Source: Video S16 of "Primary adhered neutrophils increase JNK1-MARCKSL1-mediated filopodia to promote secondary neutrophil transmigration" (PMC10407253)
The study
The authors perfuse primary human neutrophils over cultured human umbilical vein endothelial cells (HUVECs), inflamed with TNFα, and test what endothelial kinase signalling does during leukocyte transendothelial migration.

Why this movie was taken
It belongs to a set of flow assays in which kinases are inhibited or overexpressed in the endothelium. Here the HUVEC monolayer, treated with TNFα overnight, was transduced with GFP-JNK2 (if S16) or overexpresses JNK1 (if S17). Neutrophils are perfused at 0.8 dyne/cm² and are added at the start of the video. Single panel, greyscale widefield transmitted light, 10x objective; no fluorescent marker is shown. Clock at top left, apparently min:sec, running from 00:00 to 14:15; stated total about 15 min. Scale bar 100 µm.

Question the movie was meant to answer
How do neutrophils interact with this endothelial monolayer under flow over time, and does overexpressing the kinase change that compared with a GFP control filmed separately?

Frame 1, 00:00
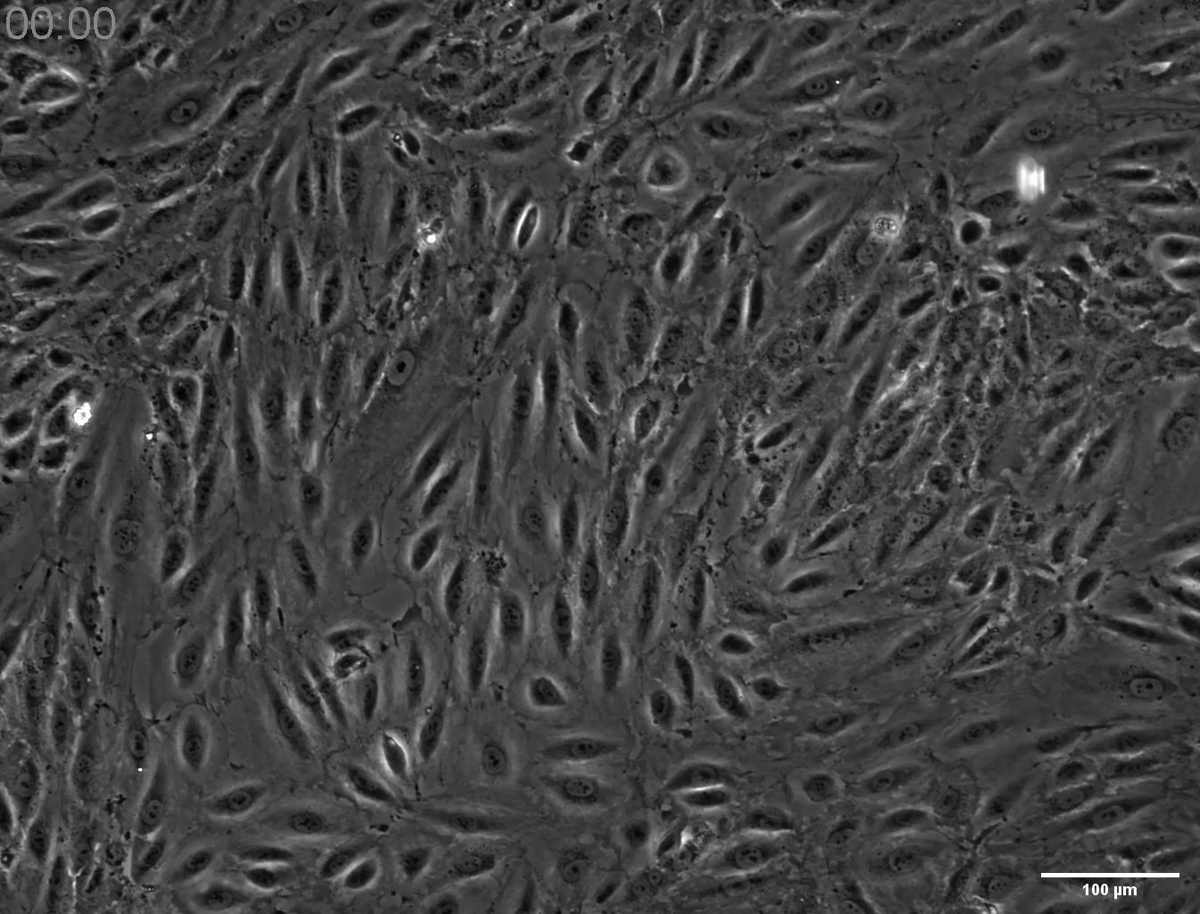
The inflamed endothelium is ready to capture leukocytes, but the neutrophils have not yet settled on it. HUVECs form a nearly continuous sheet, many of them spindle-shaped and lying parallel in local swirls. That shape fits overnight TNFα, which is known to elongate endothelial cells, though crowding could contribute. The sheet is not perfect: in the open centre, a smooth, sharply edged patch about 40 by 30 µm lies between HUVECs and is probably a gap or a very thin lamella. TNFα also makes HUVECs display E-selectin, ICAM-1, VCAM-1 and chemokines. Neutrophils in flow are slowed by selectins, arrest when chemokines activate their β2 integrins to bind ICAM-1, crawl, and then cross, mostly at cell-cell junctions. Phase contrast can follow this, because a neutrophil is round and bright above the sheet and dark and spread beneath it (PMC10503216).

The experiment asks whether extra endothelial JNK alters any of these steps, perhaps by changing adhesion-receptor clustering or junction opening; neither molecule is visible here.

At this moment I see no clear population of arrested or transmigrated neutrophils. The sheet has crowded, ruffled patches and a few bright, granular bodies, about 15–20 µm across where measurable, that are probably dying endothelial cells or debris. One bright, smeared object near the crowded patch is probably something carried in the stream, possibly a neutrophil. This is effectively the baseline for counting what arrives.

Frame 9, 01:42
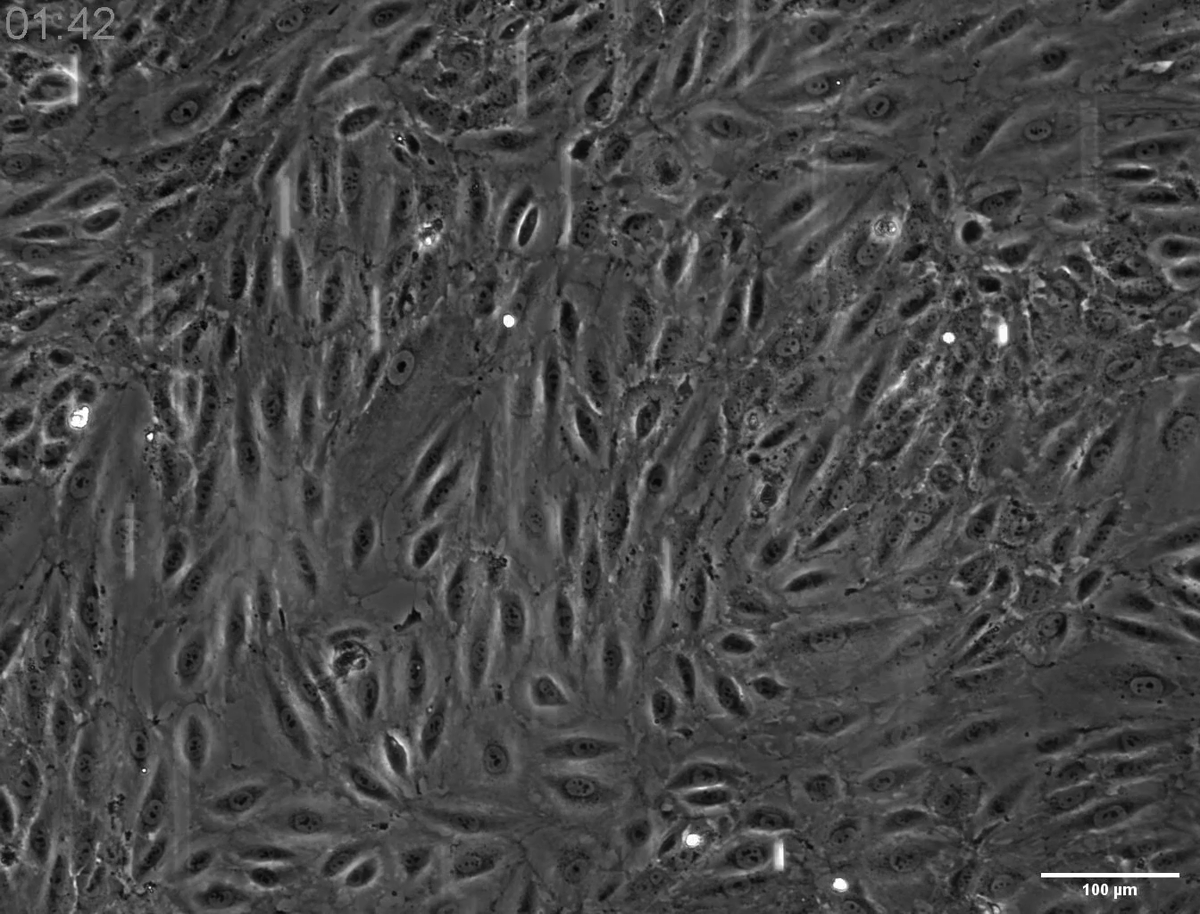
Neutrophils have reached the inflamed endothelium, and the HUVECs are beginning to capture them. The stream stays essentially empty for over a minute, probably while cells travel through the tubing, and the first faint streaks appear at 01:29. By 01:42 there are many parallel streaks, which are neutrophils moving during the exposure. The long, faint ones are probably travelling freely above the sheet, while two short, bright ones, including one over the crowded patch, are moving more slowly and are probably near or on the surface.

About four compact, bright bodies, roughly 9 µm across, fit neutrophils held on top of the sheet, although one sits where debris lay earlier. Selectin tethering could explain the slowing and integrin–ICAM-1 binding a firm arrest, but one frame cannot separate arrest from slow rolling.

I see no flattened, dark neutrophils and no obvious change in the HUVEC sheet. The smeared object at 00:00 was gone by 00:12; at over 20 µm wide, it was more likely a clump or debris than a single neutrophil.

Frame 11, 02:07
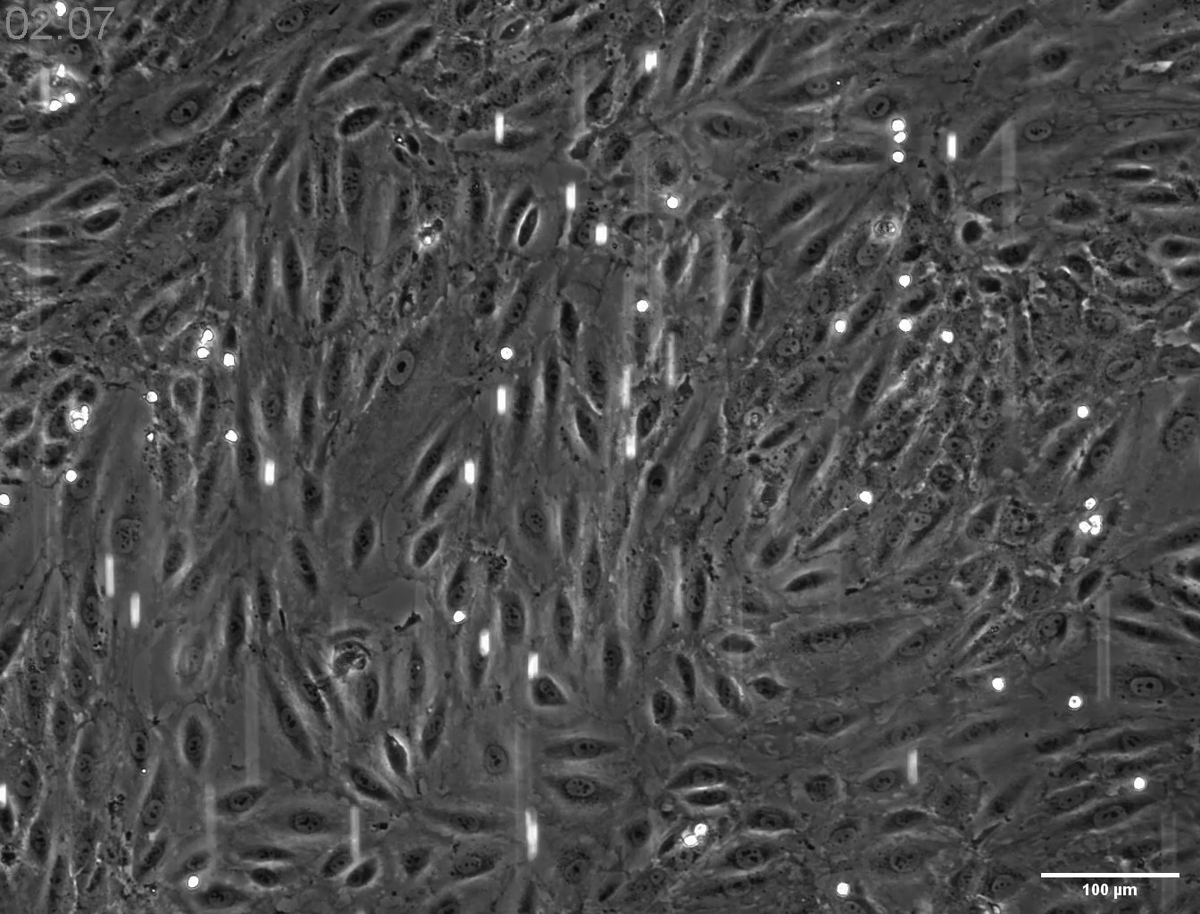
The inflamed endothelium has moved into rapid capture: compact neutrophils on the HUVECs rise from about four to roughly 35 in 25 s. Many that had landed by 01:54 are in the same places at 02:07, so they are arrested or nearly so, which fits chemokine-activated β2 integrins holding ICAM-1. One neutrophil from 01:42 also holds its place throughout; another apparently stays put for 12 s, then slides about 23 µm along the flow axis, suggesting a reversible bond, unless a new arrival replaced it.

Many short, bright streaks are probably neutrophils rolling on selectins, slower than the long, faint ones still in the stream. Some captures cluster: a pair along the flow axis becomes a row of three, perhaps because bound neutrophils tether followers through L-selectin–PSGL-1, or because that endothelial patch is especially adhesive.

A few arrested cells look slightly irregular, possibly starting to polarise. None is clearly flat and dark, and the HUVEC sheet looks unchanged. A kinase effect on capture cannot be judged without the control.

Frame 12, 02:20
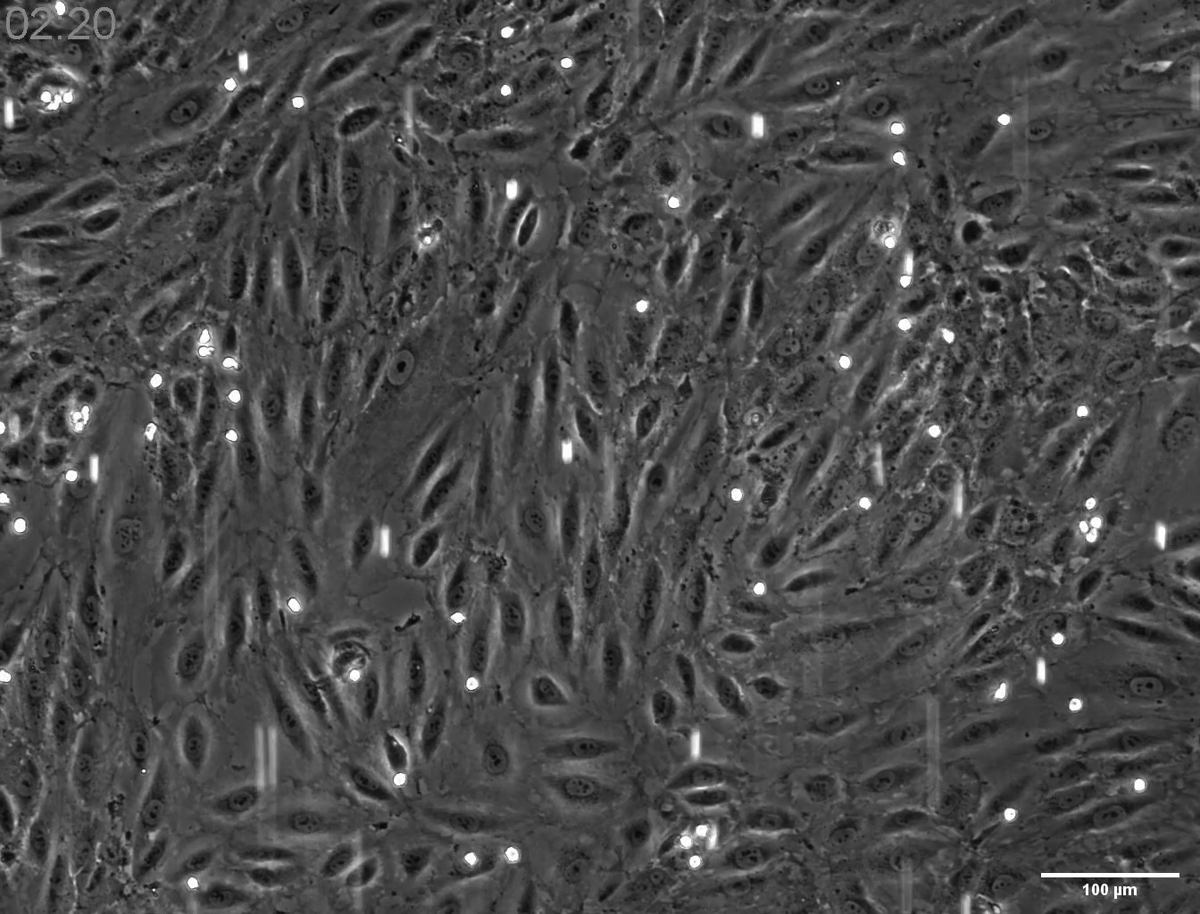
The HUVECs keep gaining neutrophils at about the same pace as before, although some captures are failing. Compact cells rise from about 35 to roughly 55 in 13 s, with new ones scattered across the whole sheet, so binding sites are not confined to the crowded patches. Most earlier cells keep their places, as expected for integrin-held arrest. However, at least two isolated cells have left their sites, and the row of three is down to two, which weakens the case for that being an especially stable patch.

One neutrophil apparently shifts about 25 µm along the flow axis, and others by only a few micrometres in the same direction. This fits slow rolling or creeping under shear before β2 integrins hold fully, although the longer shift could be a replacement. Fast, streaked cells still pass among them.

A few held cells are now angular or slightly elongated, probably beginning to spread or polarise. None is yet flat and dark, so there is no evidence of crossing, and the HUVEC sheet looks unchanged.

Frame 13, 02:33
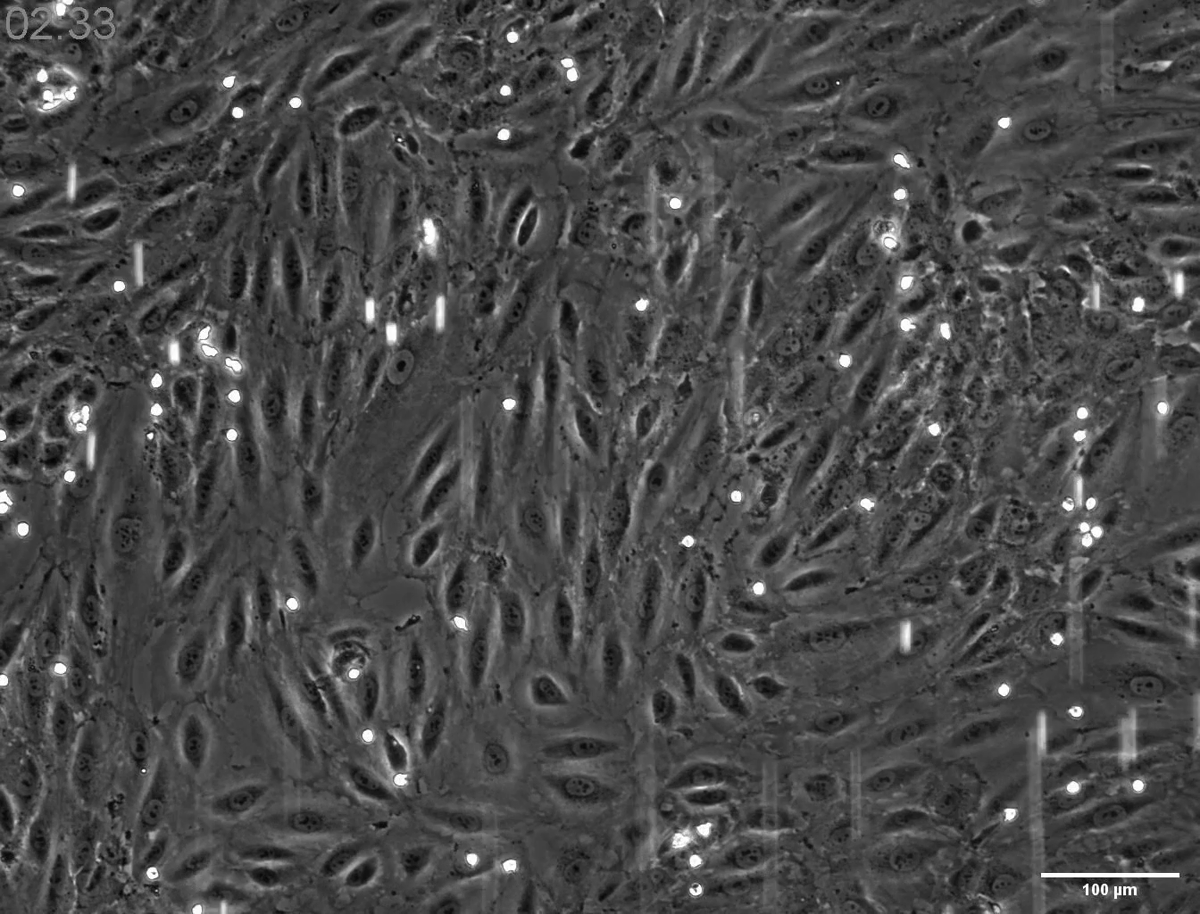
The HUVECs are still capturing neutrophils at about the pace of the last interval: held cells rise from about 55 to roughly 75 in 13 s. New ones land across the sheet and beside cells already bound. The group of four is now five, with a second neutrophil held just upstream and a streaked one passing between. This again fits secondary tethering or a locally sticky patch of endothelium, and stream lines that repeatedly deliver cells there could do the same.

Most earlier cells keep their places to within a few micrometres, so arrest is mostly durable. At least one isolated neutrophil has left, and an aligned pair may have slid about 25 µm, unless one left and another arrived.

More held neutrophils now have angular or lobed outlines, and a few show darker spots inside. They are probably activating and beginning to spread as integrins engage and actin reorganises. None is convincingly flat and dark, so crossing is not yet shown, and the HUVEC sheet shows no new gaps.

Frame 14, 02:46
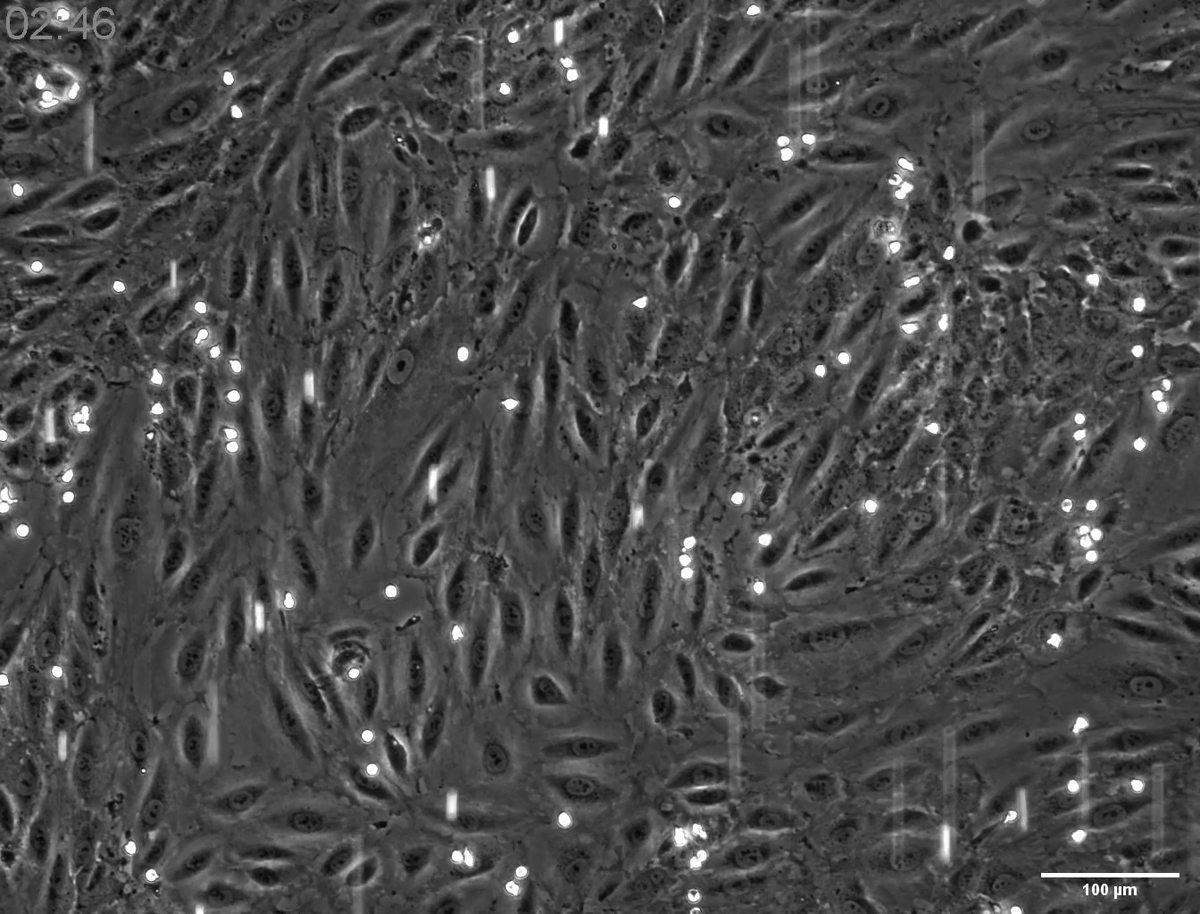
The endothelium is now capturing neutrophils slightly faster than in the last interval: held cells rise from about 75 to roughly 95 in 13 s. Two groups of three form, one beside a cell that was already held and the other where none sat before. So neighbours may help followers tether, but they are not required; a locally adhesive patch or arrival as a clump could also seed a group.

Arrest is still selective. Most bound cells stay within a few micrometres, but at least four isolated neutrophils have left their sites, presumably released by shear before integrin bonds matured.

The clearest progress is in cells that stayed. Two well-separated neutrophils become pointed, one wedge-shaped and one with projections on opposite sides, and another turns triangular. They are probably extending actin-driven protrusions as β2 integrins and chemokine receptors signal, the step before crawling. All three remain bright, so they are still above the sheet. I see no crossing and no new gaps in the HUVECs.

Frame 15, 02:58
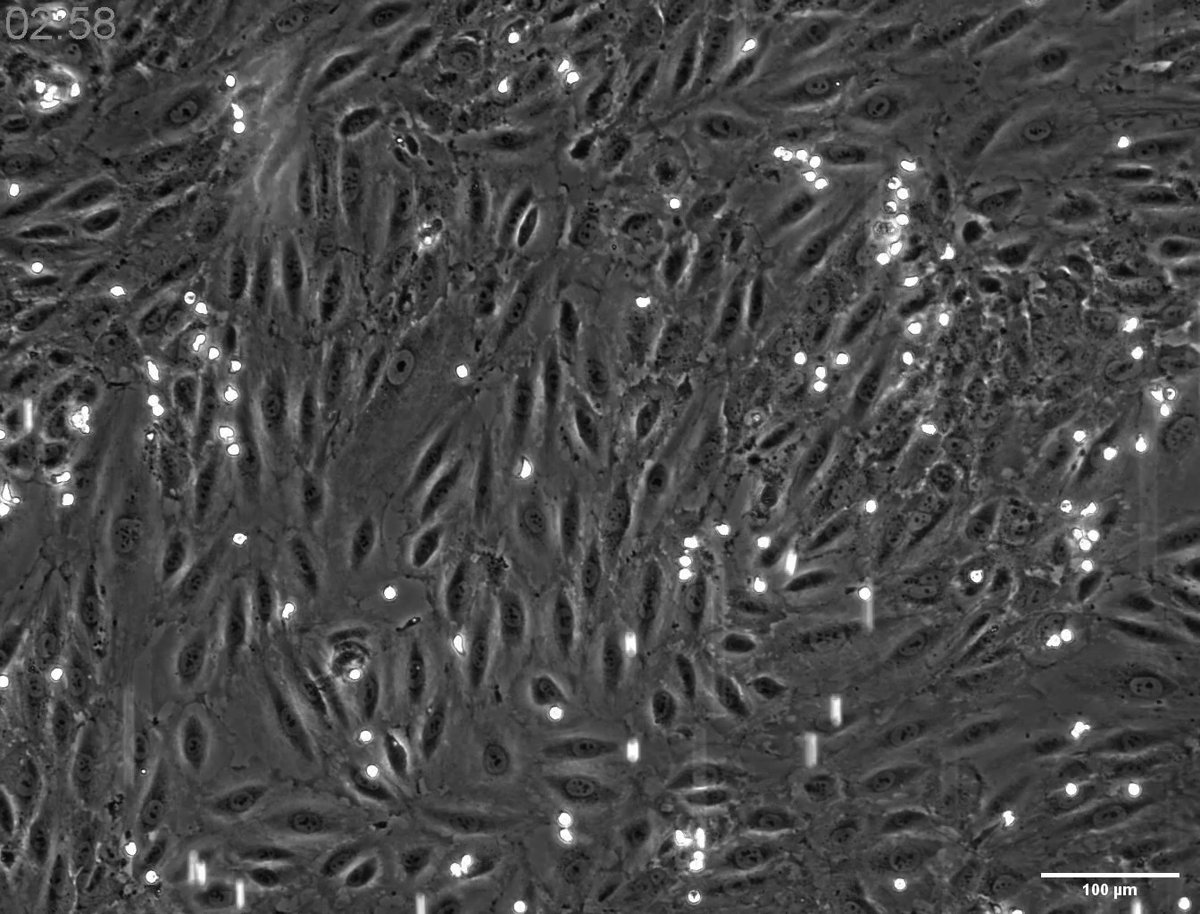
The HUVECs are still capturing neutrophils, now largely beside cells already bound. Held cells rise from about 95 to roughly 110 in 12 s, and about 70% of the new ones sit within 25 µm of a cell held earlier, about three times what random landing would give. A group of three becomes a chain of about six, two pairs grow to three and about four, and a single cell gains a neighbour. This strengthens the case for secondary tethering or locally adhesive endothelium, although repeated delivery along the same stream lines could contribute. In other work, HUVECs with high ICAM-1 form such adhesion hotspots (reviewed in PMC10503216). Neutrophils also land alone, so bare endothelium still captures them.

At least four earlier cells leave their sites. One is the neutrophil with opposed projections: a teardrop-shaped cell now sits about 47 µm away, too far for ordinary crawling in 12 s. Either the first cell slid or detached, or a new one arrived, so its shape at 02:46 did not prove stable arrest.

Other held neutrophils are angular or show dark centres, probably early spreading. A dark, round patch newly visible in the crowded sheet is about 20 µm wide and may be an endothelial cell, so I see no clear crossing.

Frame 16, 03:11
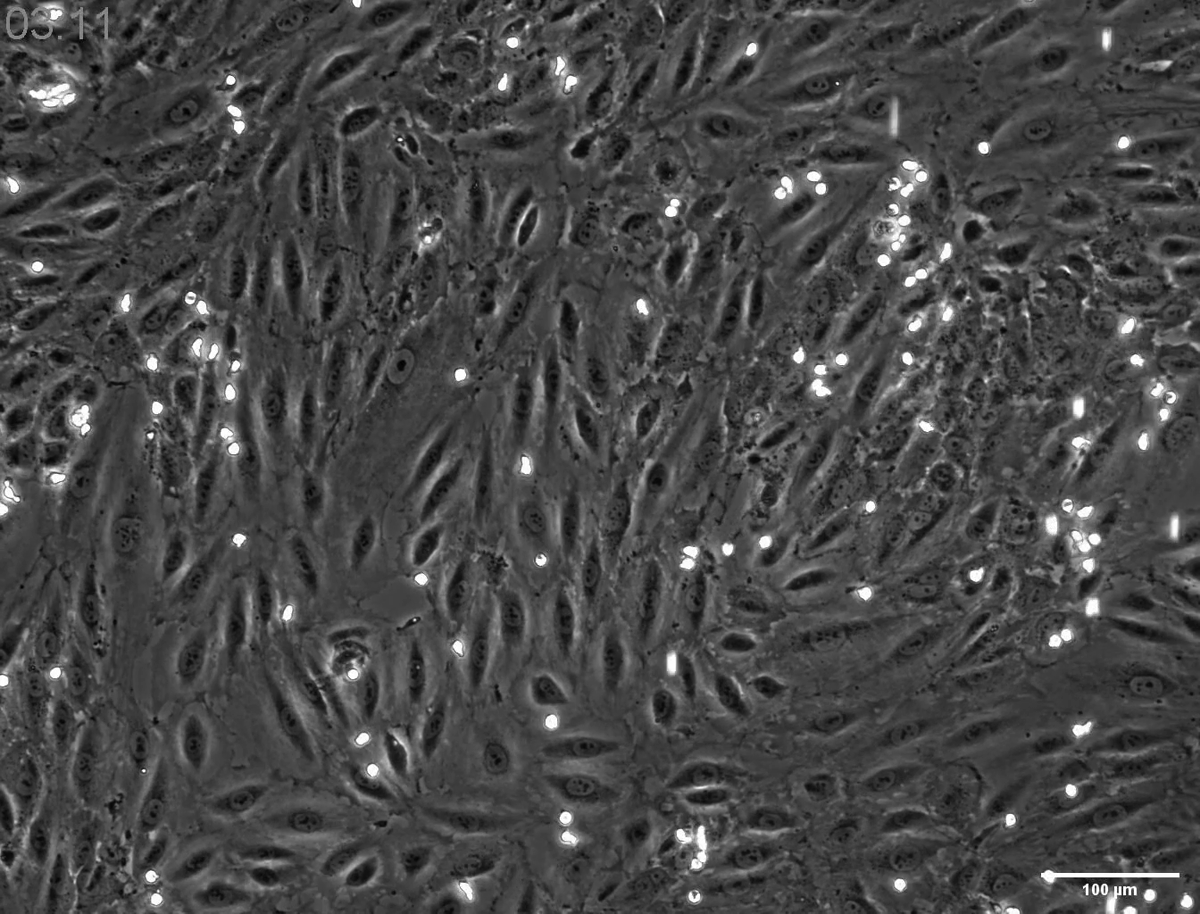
The captured neutrophils are now mainly changing shape, while net gain on the HUVECs slows: held cells stay near 110, because new landings are largely offset by losses. Isolated cells appear and disappear across the sheet, and the chain of six is down to four. Its two downstream members hold, but two others now sit about 20–30 µm downstream of the lost ones, so they either slid or are new arrivals. The column beside the granular body gains about two, so clustering still favours some sites.

Many cells that stayed have gone from round to oval, pointed or lobed, including several beside the crowded patch. They are probably polarising as chemokine signals and β2 integrin engagement drive actin into a leading edge. Most move only a few micrometres, so spreading precedes any obvious crawling. A few have dark centres, but retain bright rims, so crossing remains unproven. The dark, round patch stays put, which supports an endothelial cell. The sheet shows no clear new gaps.

